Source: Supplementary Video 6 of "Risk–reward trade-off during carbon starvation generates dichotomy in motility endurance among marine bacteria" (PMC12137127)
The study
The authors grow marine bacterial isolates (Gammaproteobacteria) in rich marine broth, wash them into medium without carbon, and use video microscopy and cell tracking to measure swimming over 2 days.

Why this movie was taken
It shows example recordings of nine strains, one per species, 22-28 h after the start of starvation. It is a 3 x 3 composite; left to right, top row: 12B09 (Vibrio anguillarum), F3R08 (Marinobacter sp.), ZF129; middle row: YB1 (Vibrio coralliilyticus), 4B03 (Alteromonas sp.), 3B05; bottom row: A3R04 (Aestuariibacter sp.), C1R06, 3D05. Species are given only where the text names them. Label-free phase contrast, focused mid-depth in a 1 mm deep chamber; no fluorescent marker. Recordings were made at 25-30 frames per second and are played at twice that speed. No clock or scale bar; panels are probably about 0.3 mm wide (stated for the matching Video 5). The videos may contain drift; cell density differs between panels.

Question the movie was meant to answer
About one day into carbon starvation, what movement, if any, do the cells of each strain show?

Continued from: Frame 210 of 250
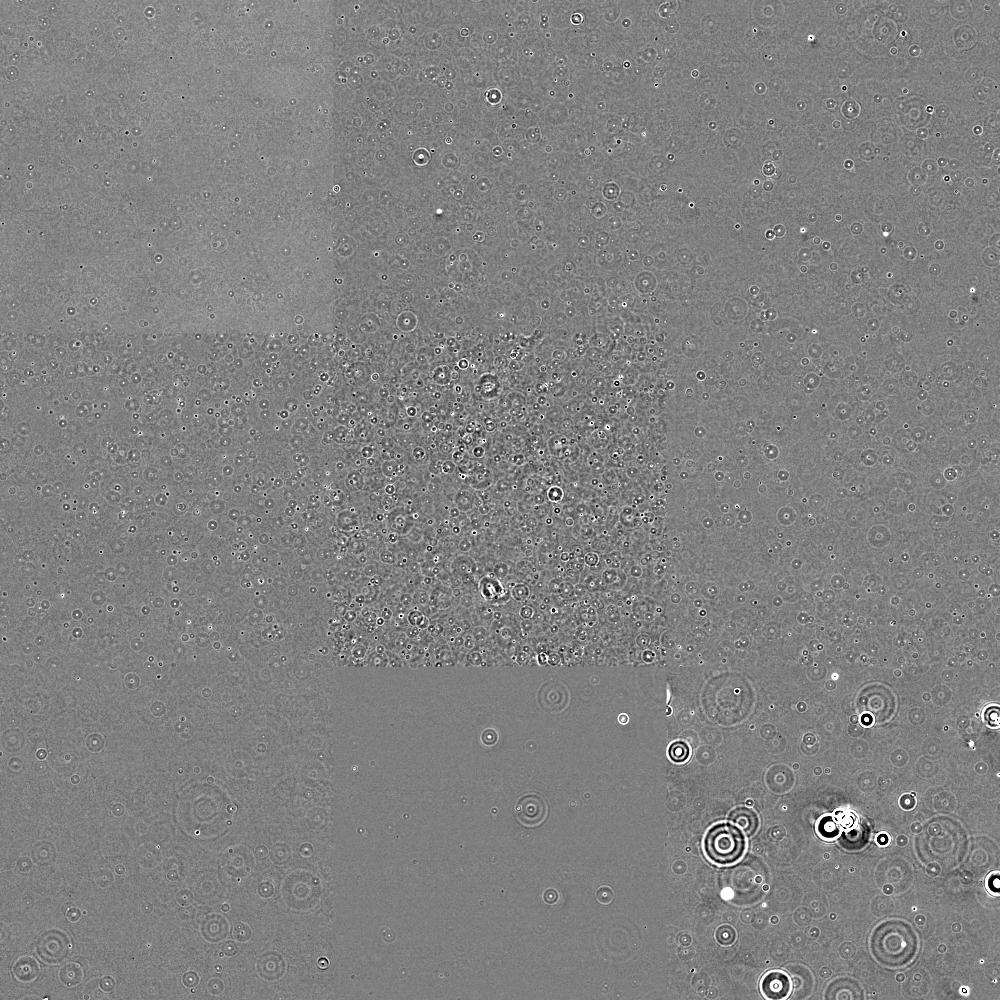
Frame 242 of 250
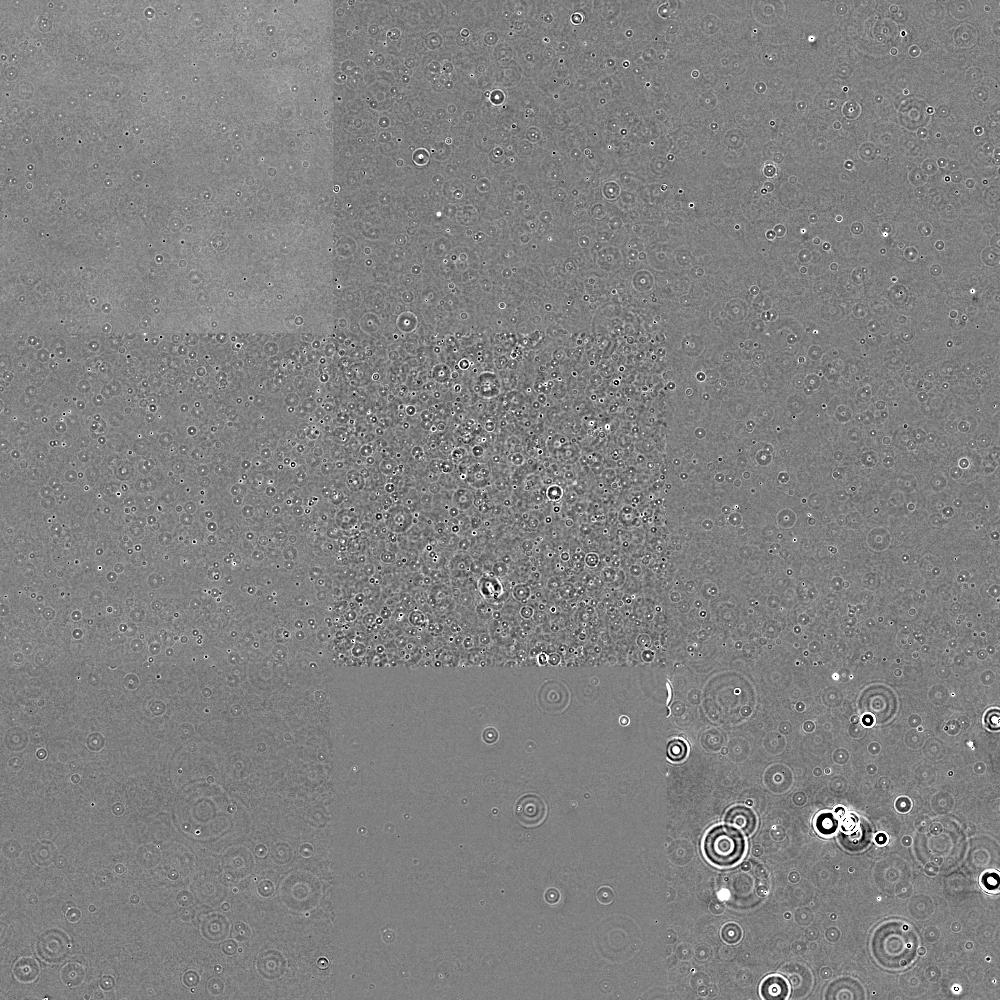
3B05 gives a clear contrast between swimming and rest. A ringed cell advances smoothly by about 15 µm while residents nearby move 2-3 µm or less, and in the crowded part of the field small cells run much farther, up to about 70 µm in roughly a second. Neither drift nor diffusion explains this, so these cells probably still hold the ion gradient that turns their flagella. Resting neighbours under the same starvation may have shut down or lost their motors, or may be dead.

A3R04 shows the same contrast: about eleven cells swim, one for about 60 µm along a curved path, beside fixed residents. 4B03 keeps about twenty swimmers among slowly drifting cells, and 12B09 and F3R08 keep runs of up to about 30 µm. YB1 swims throughout.

ZF129 is quiet except for its slow cell, which still gains several micrometres. C1R06's mover advances about 11 µm while larger objects barely move.

In 3D05 large bodies creep 2-8 µm in differing directions and parts of the central cluster shift against each other, consistent with local pushing or slow flow.

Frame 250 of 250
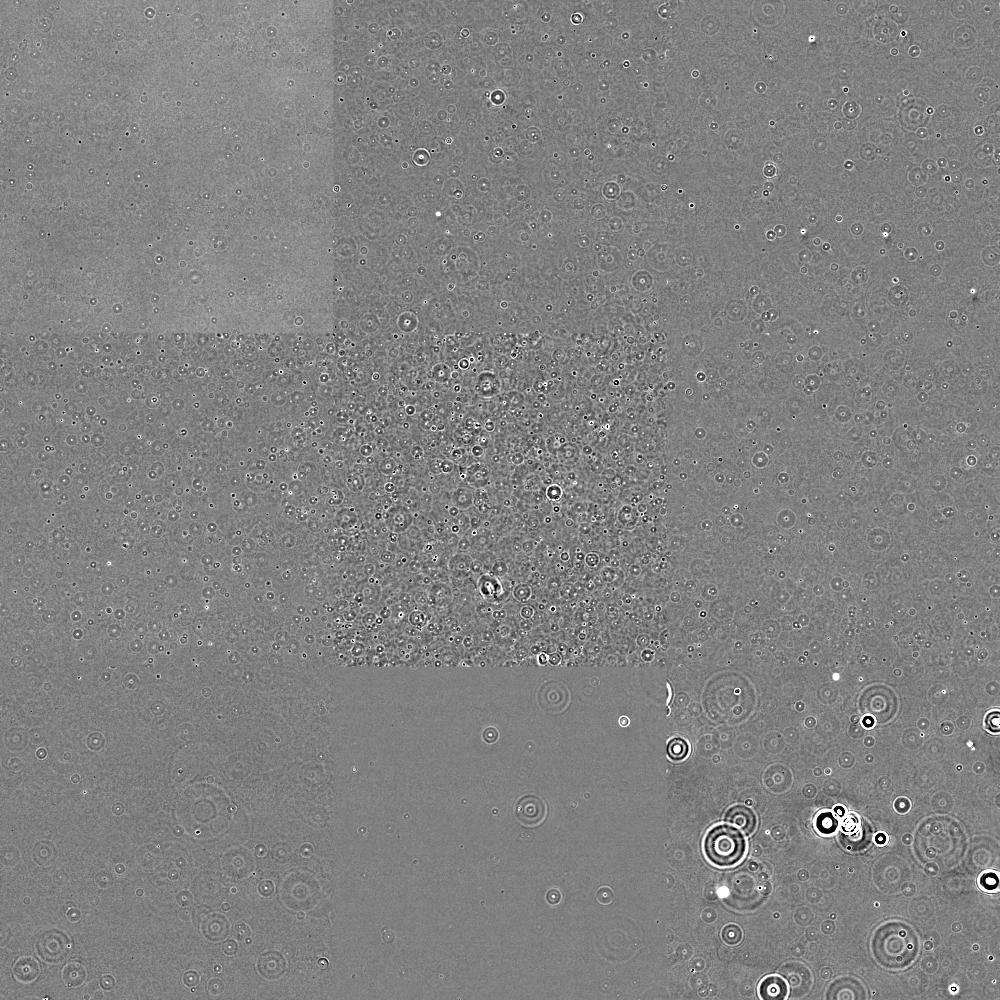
Swimming continues to the end of the movie. Within about a third of a second, swimmers in YB1, 3B05 and A3R04 cover up to about 15-20 µm, far beyond diffusion, so their motors probably still have an ion gradient to run on. In 3B05 two ringed cells shift only about 5-6 µm in different directions and bright residents nearby stay within about a micrometre, so fast, slow and resting cells share one field.

A3R04 still has at least half a dozen moving cells among fixed residents. 4B03, F3R08 and 12B09 show fewer measurable runs, as expected from so short an interval. No fast cell is evident in ZF129 or C1R06, whose slow movers advance by only a micrometre or a few. 3D05's small cells keep moving while its large bodies creep 3 µm or less.

A day without carbon therefore leaves swimmers in nearly every strain shown, as a majority in YB1 and a small minority in ZF129. These seconds cannot show whether resting cells saved energy by stopping, ran out of reserves, never swam or died.

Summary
These marine bacteria swim by turning flagella with an ion gradient. After a day without external carbon, that gradient must be paid for from internal reserves or biomass. The movie spans roughly 8-10 s of real time, if every recorded frame was kept.

Cells in at least eight of the nine strains swim on smooth individual paths past resting neighbours, and no strain visibly switches behaviour. YB1 is the most uniformly motile. 3D05's small cells swim around its large bodies. 3B05's swimmers crowd toward one edge while its resting cells lie across the whole field. 12B09, F3R08, 4B03 and A3R04 are mixtures: about ten A3R04 cells and twenty 4B03 cells can be followed swimming in most one-second intervals. ZF129 has a few swimmers among many residents, including one slow cell that turns almost straight back near frame 122. C1R06 has one small cell that travels nearly 60 µm while most neighbours stay within a few micrometres.

Rough speeds are 30-45 µm/s in YB1, 3B05 and A3R04, 20-30 in 4B03 and 3D05, and 13-20 in 12B09 and F3R08. Slow drift carries many 4B03 cells together by up to about 14 µm over the movie; it does not explain the runs.

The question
A day into starvation, swimming is clear throughout (frames 1-250) in YB1, 3B05, 3D05, A3R04, 4B03, F3R08 and 12B09. It is clear but rare in ZF129 (fast cells mainly in frames 1-191, the slow cell to frame 250). C1R06 is the weak case: one slow directed mover (frames 1-242) and no convincing fast swimmer; faint specks there are resting cells fading in and out of view. The companion composite of nine other strains at the same age (Supplementary Video 5, labelled as without motility) shows very few directed tracks, so these paths are not a product of drift or compression.

The strains therefore differ mainly in what share of cells still swims. True motile fractions need three-dimensional tracking, because swimmers leave focus and crowding hides cells. This window cannot show whether resting cells stopped, died or never swam.

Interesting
1. Swimmers pass resting cells of the same strain in the same medium, clearest in A3R04, 3B05 and 4B03. Unequal reserves, flagellar loss, motor shutdown or death could cause this. I am confident in the mixture, not the cause. A membrane-potential dye, flagellar staining and viability staining on tracked cells, or re-feeding, could separate these.

2. 3B05's swimmers are concentrated on one side while its residents are spread evenly, and YB1's swimmers are also denser on one side. Starved cells may still steer, for example toward oxygen, but uneven loading or flow is possible. My confidence in taxis is low. Mapping swimmers across the chamber with oxygen measured, or using a non-chemotactic mutant, would test it.

3. The slow ZF129 cell moves at roughly 8 µm/s, turns back, runs at about 20 µm/s and then slows again; the C1R06 mover goes at about 4-12 µm/s. These could be weakly powered motors near energy exhaustion, or cells tilting out of the plane, and for C1R06 a local current. Three-dimensional tracking against killed cells, then adding carbon, would decide.

4. In 3D05 one large body creeps about 35 µm while others move differently. Swimmers may push or tow aggregates, but slow local flow is an equal alternative. Inert beads at several depths, with motors stopped by an ion-gradient inhibitor, would test it.

